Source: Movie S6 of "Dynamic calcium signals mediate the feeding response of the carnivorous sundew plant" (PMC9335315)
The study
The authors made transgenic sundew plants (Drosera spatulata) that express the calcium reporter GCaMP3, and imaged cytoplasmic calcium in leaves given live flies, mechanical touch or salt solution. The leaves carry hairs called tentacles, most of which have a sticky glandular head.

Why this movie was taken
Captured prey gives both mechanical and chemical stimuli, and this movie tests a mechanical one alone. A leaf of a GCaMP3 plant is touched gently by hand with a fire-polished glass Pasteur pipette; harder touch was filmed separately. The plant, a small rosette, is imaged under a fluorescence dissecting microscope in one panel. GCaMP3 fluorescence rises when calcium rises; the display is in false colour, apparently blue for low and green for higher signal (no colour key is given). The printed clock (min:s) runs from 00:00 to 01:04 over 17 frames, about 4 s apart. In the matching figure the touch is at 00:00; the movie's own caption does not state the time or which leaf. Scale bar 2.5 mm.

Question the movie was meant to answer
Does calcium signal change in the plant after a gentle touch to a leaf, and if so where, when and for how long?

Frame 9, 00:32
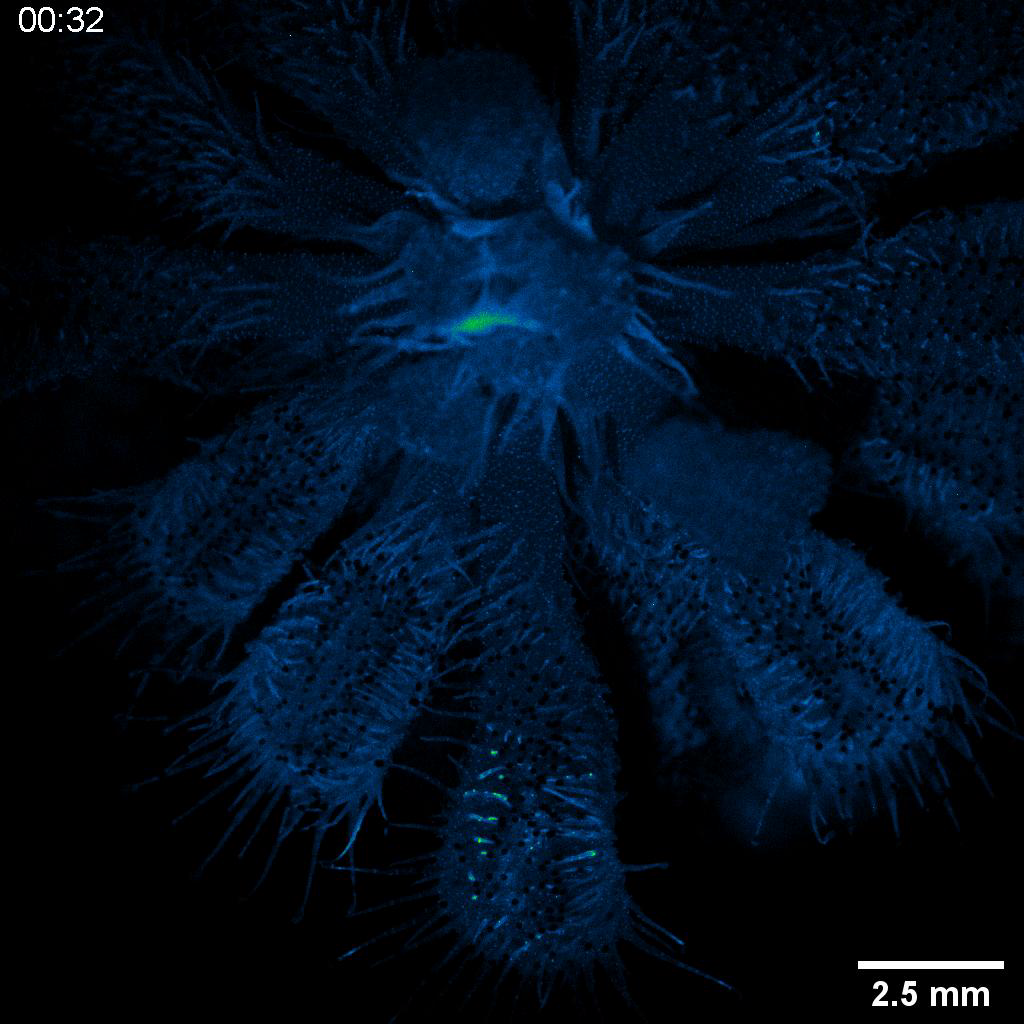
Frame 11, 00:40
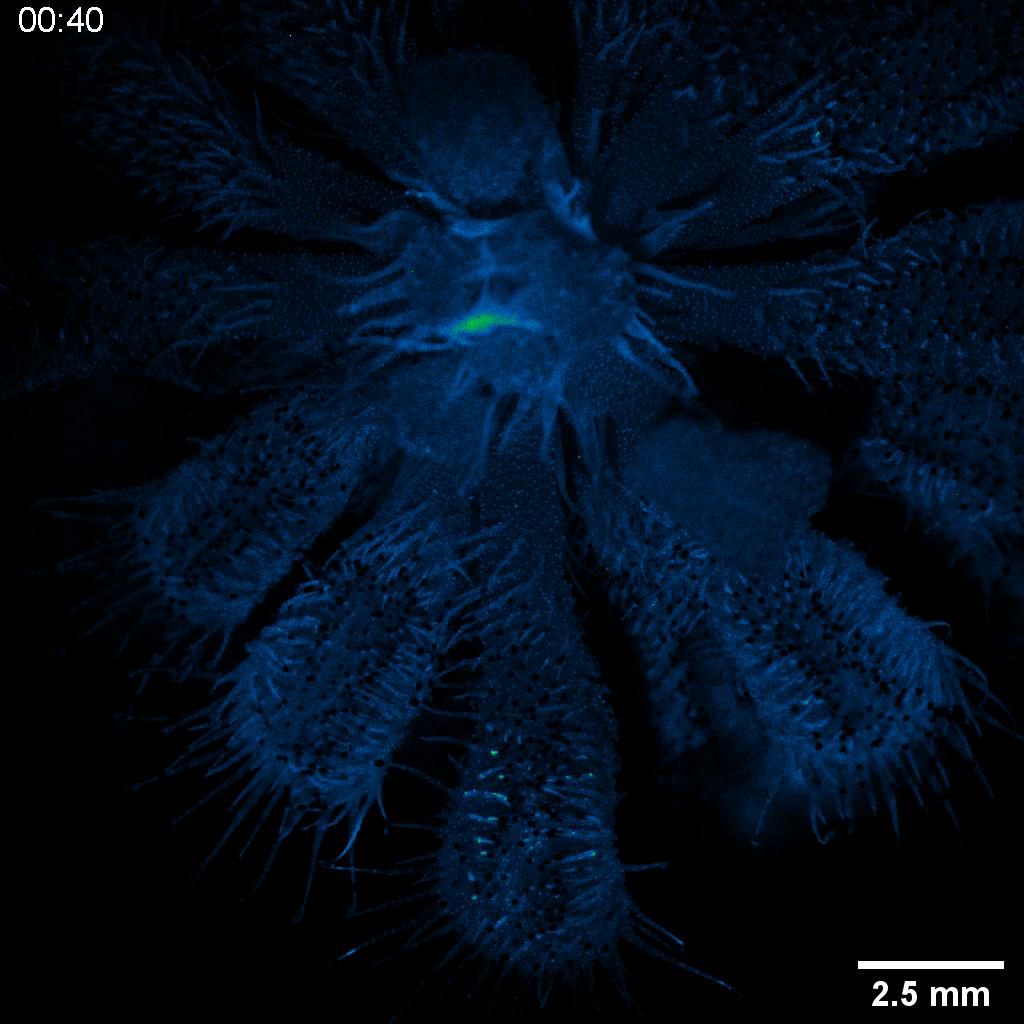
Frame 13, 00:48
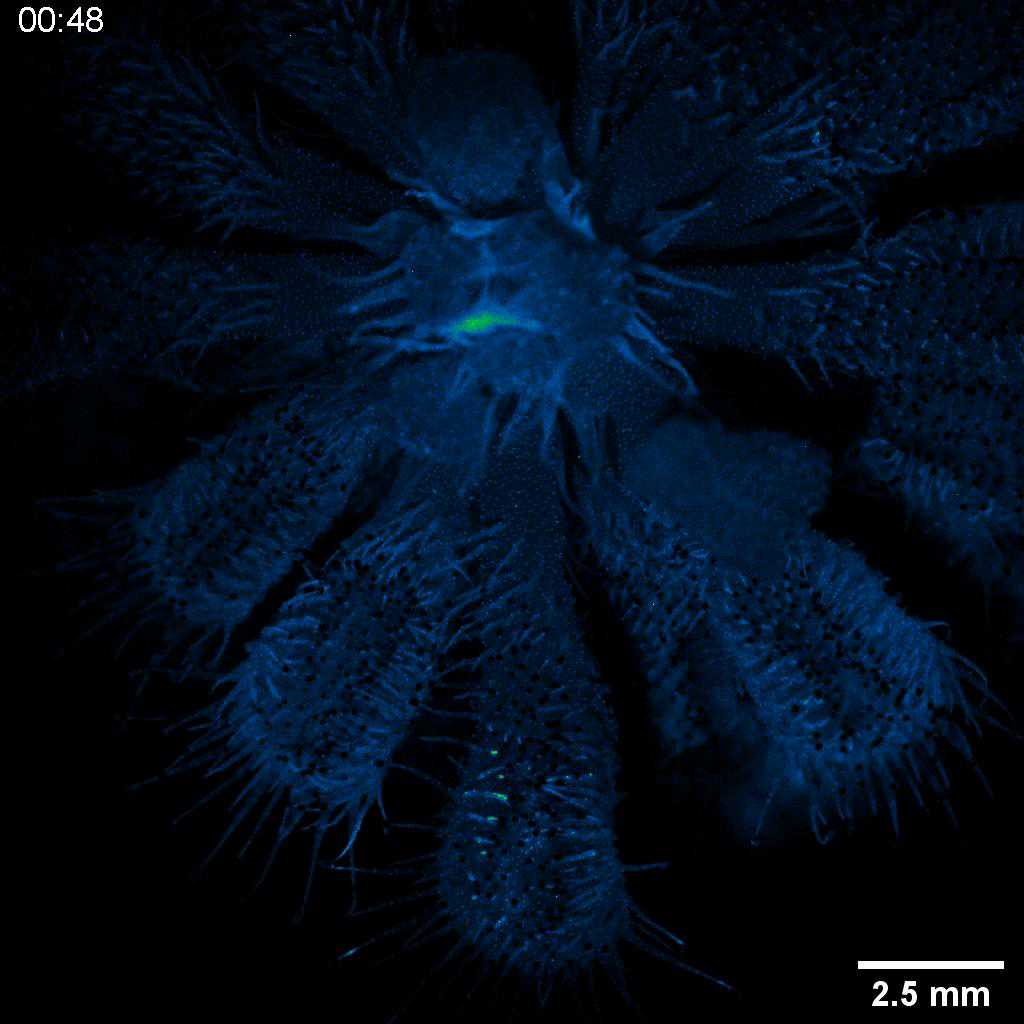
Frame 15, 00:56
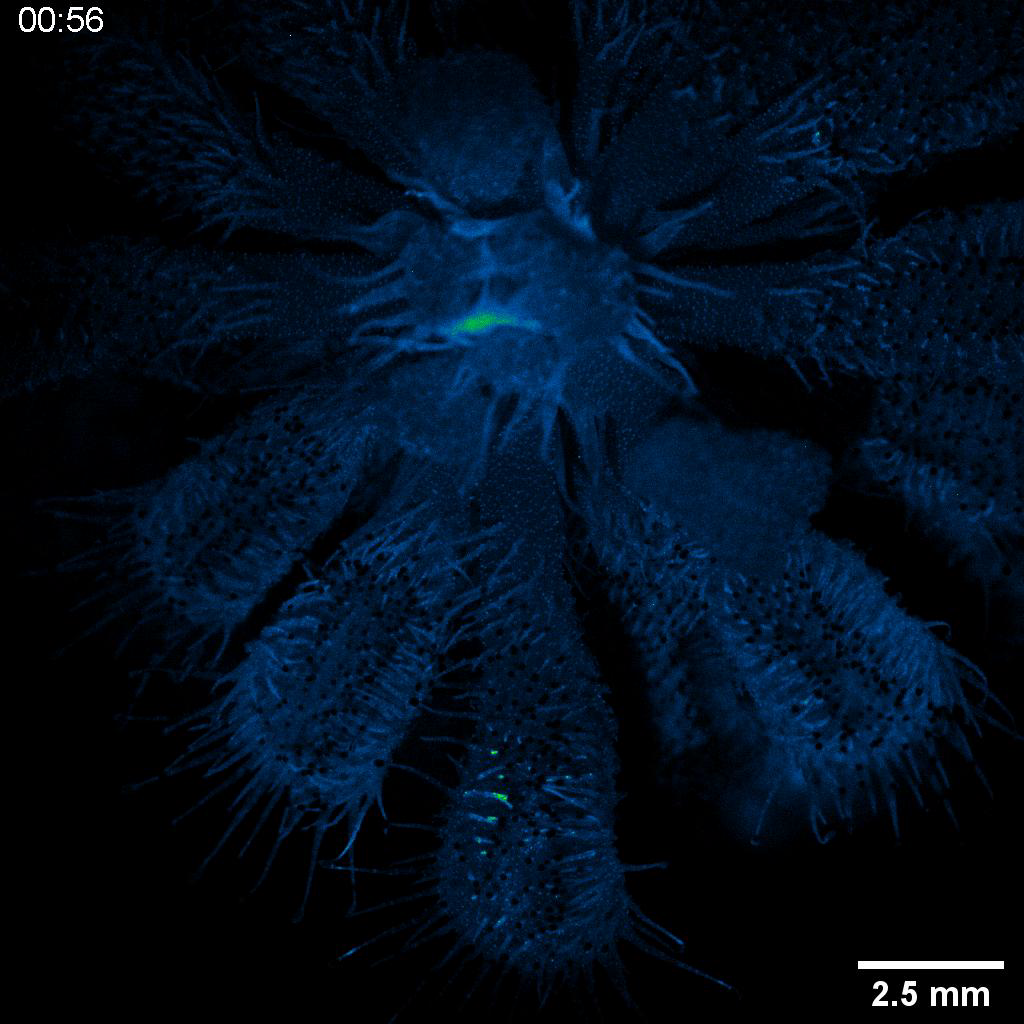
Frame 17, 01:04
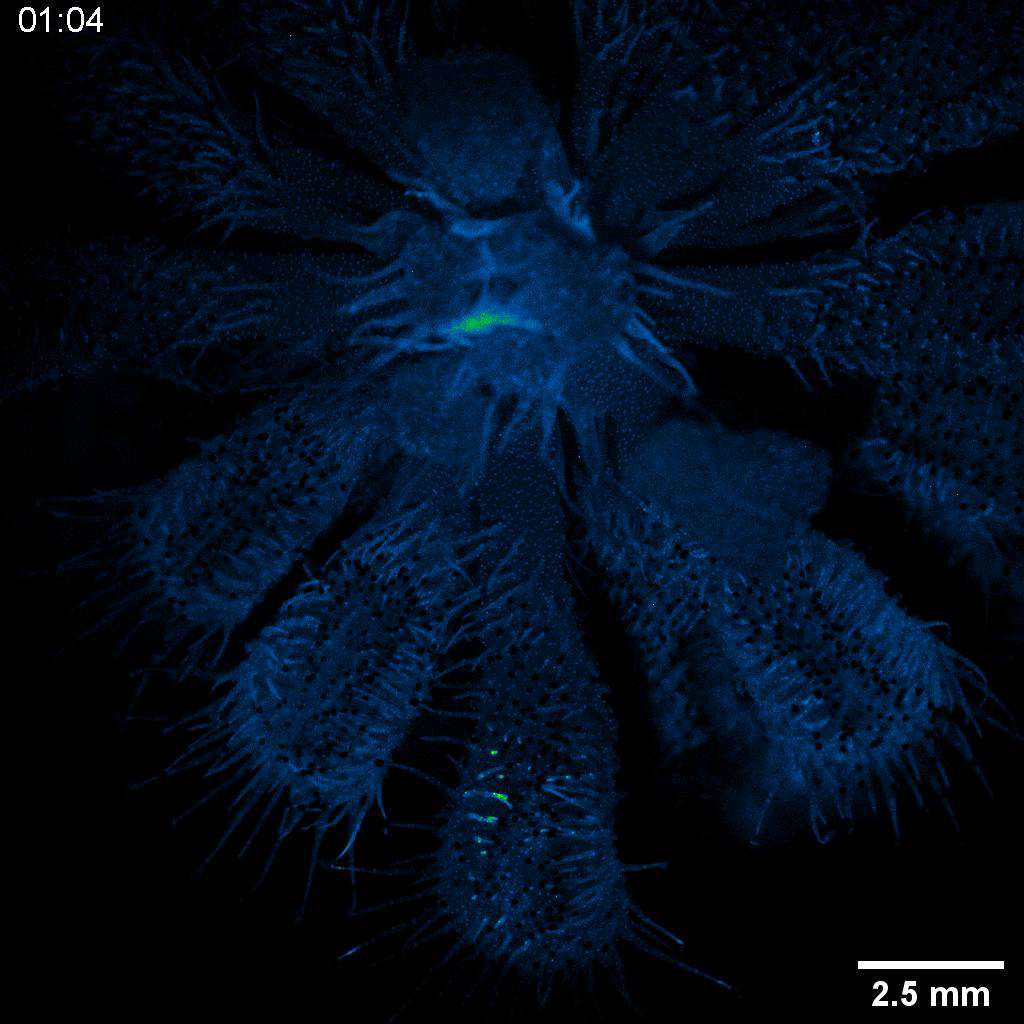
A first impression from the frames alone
A few neighbouring tentacles regain calcium about 30 s after the touch and hold it while the opposite flank keeps recovering. Seen: GCaMP3 in these stalks reaches a low near 00:40, climbs through 00:56 to about half again above that low, and stays there to 01:04. A neighbour follows and still edges up at the end. The persistent stalk on the other flank keeps fading, so this is not a change in illumination, and posture and focus hold. A single transient would only decay. Known: other work reports repeated action potentials in a tentacle after one touch. Inference: the second phase could be renewed electrical activity, release from internal stores, continued pulling by mucilage that stuck tentacles together, or slight damage. Adjacent stalks rising close together hints at a shared cause, such as a mucilage bridge or coupling through their bases.

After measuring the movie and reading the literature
Touched sundew tentacles show a delayed calcium comeback
In one sundew leaf touched gently once, calcium fell for about half a minute and then rose again in a few scattered hairs while others kept fading; the same leaf did it more strongly after a hard touch.

Sundew tentacles sense prey by touch, and the source paper calls the calcium rise after a gentle touch transient. The first reader saw that a few tentacles do not simply fade. In this one leaf the pixels agree. The strongest stalk falls from 136 to 59 grey levels by 00:40, climbs to 93 by 00:56 and holds. Its neighbour climbs from 41 to 55 and is still rising at the end. Seven of 27 bright objects on the touched leaf rise beyond four standard deviations, four fall and sixteen do neither; none of 57 objects on other leaves rises by more than 2%. With a stricter 20% rule, four of 23-26 objects rise, whatever the threshold.

One part fails. This is not one flank re-lighting while the other recovers: risers lie on both sides and are not significantly clustered. The two neighbours may share a cause, but nothing shows it.

Movie S7 films the same leaf hit hard. Half a minute to a minute later, eight of 16 objects in its right half rise again by more than 20%, one after another, and none of 11 in the left half does, although both halves peaked equally. That repeats the event but adds no independent leaf. Bent tentacles in S5 showed no return in 30 s. Fly movies cannot decide, because the fly keeps moving.

Could the tentacles be moving, and so be touched again? The neighbour stalk does jump 10.7 pixels just after the gentle touch. When calcium returns, however, risers shift by no more than 0.25 pixel in S6 and 0.15 in S7. This weakens renewed contact but leaves a static pull possible. Local damage is also possible for S7, where the re-rise lies in the half that lit first. Within that half, early brightness does not predict re-rise.

The likeliest cause is renewed activity of single tentacles. Electrodes on Drosera capensis record about 22 impulses after one touch, very variable between tentacles, and Arabidopsis leaf hairs give calcium oscillations after touch. The link to this slow calcium climb is untested: there is no voltage record, no control protein and no untouched recording of this leaf.

The paper reports flickering under live flies, shows light touch at one time, +00:04, and plots no touch trace. The delayed return is therefore unreported there, but of a known kind. It is real and modestly interesting, and needs several leaves, longer recordings and electrodes.

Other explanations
- Continued or renewed mechanical load (about 22%). For: the neighbour stalk jumps 10.7 px between f4 and f5; tentacles cross in S7. Against: risers are still when calcium returns, S6 <=0.25 px (about 4 um) and S7 <=0.15 px. A static pull without motion is not excluded; the reporter plants make little mucilage.
- Slight damage, or a local influence from the contact site (about 10%). For: in S7 all re-rising objects are in the half that brightened more at f5 (82 v 49 grey levels; right v left Fisher p 0.001-0.015 at three thresholds, objects not independent). Against: within that half, early brightness does not predict re-rise (rho -0.33 to 0.39, p>=0.16); no blade wave seen in S6 at that time.
- Spontaneous flicker (about 6%). Against: 0 of 57 on other leaves; 1 of 154 in S2 before the fly, 10 valid frames. The touched leaf has only two pre-touch frames.
- Focus, illumination or display artefact (about 2%). Against: opposite trends in one leaf, no motion, fading elsewhere.
- Coupling of the two neighbours: cannot tell; clustering test negative but weak.

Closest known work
Nearest opened: PMC10181276, Drosera capensis: one touch gives a receptor potential and a series of action potentials, very variable between tentacles. Same: repeated activity after one touch. Differs: voltage from single tentacles, no calcium, no neighbours compared. Left as new: a calcium fall then return in some tentacles of one leaf while others fade.
- PMC9335315 (source, opened): same movie; flickering under live flies, 'transient' after touch.
- PMC8904797 (passages opened): Arabidopsis trichome touch induces Ca2+ oscillations (cited from earlier work), then local waves.
- PMC10511701 (passages opened): restates trichome calcium oscillations on mechanical perturbation.
- PMC7351144 (abstract only): one touch can give two action potentials in Venus flytrap.

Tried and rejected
- 'One flank rises, the other recovers': rejected; risers on both sides.
- Clustering: p 0.26.
- Brightness, drift, focus, local motion: rejected as cause.
- My earlier idea that S7 tentacles that lit first are those that re-rise: dropped. It holds across the leaf (rho 0.34-0.72) only because the two halves differ; within the right half p>=0.16.
- First-response size as predictor in S6: not significant.
- S7 f1-4 as proof that the plateau persists: main stalk 83, 71, 71, 71, but the interval is unstated and other stalks are brighter than at S6 end. S7 f1 also has a brightness offset.
- S5: no re-rise in 5 points, 30 s is short.
- S2-S4: late or repeated rises, but a fly is present.

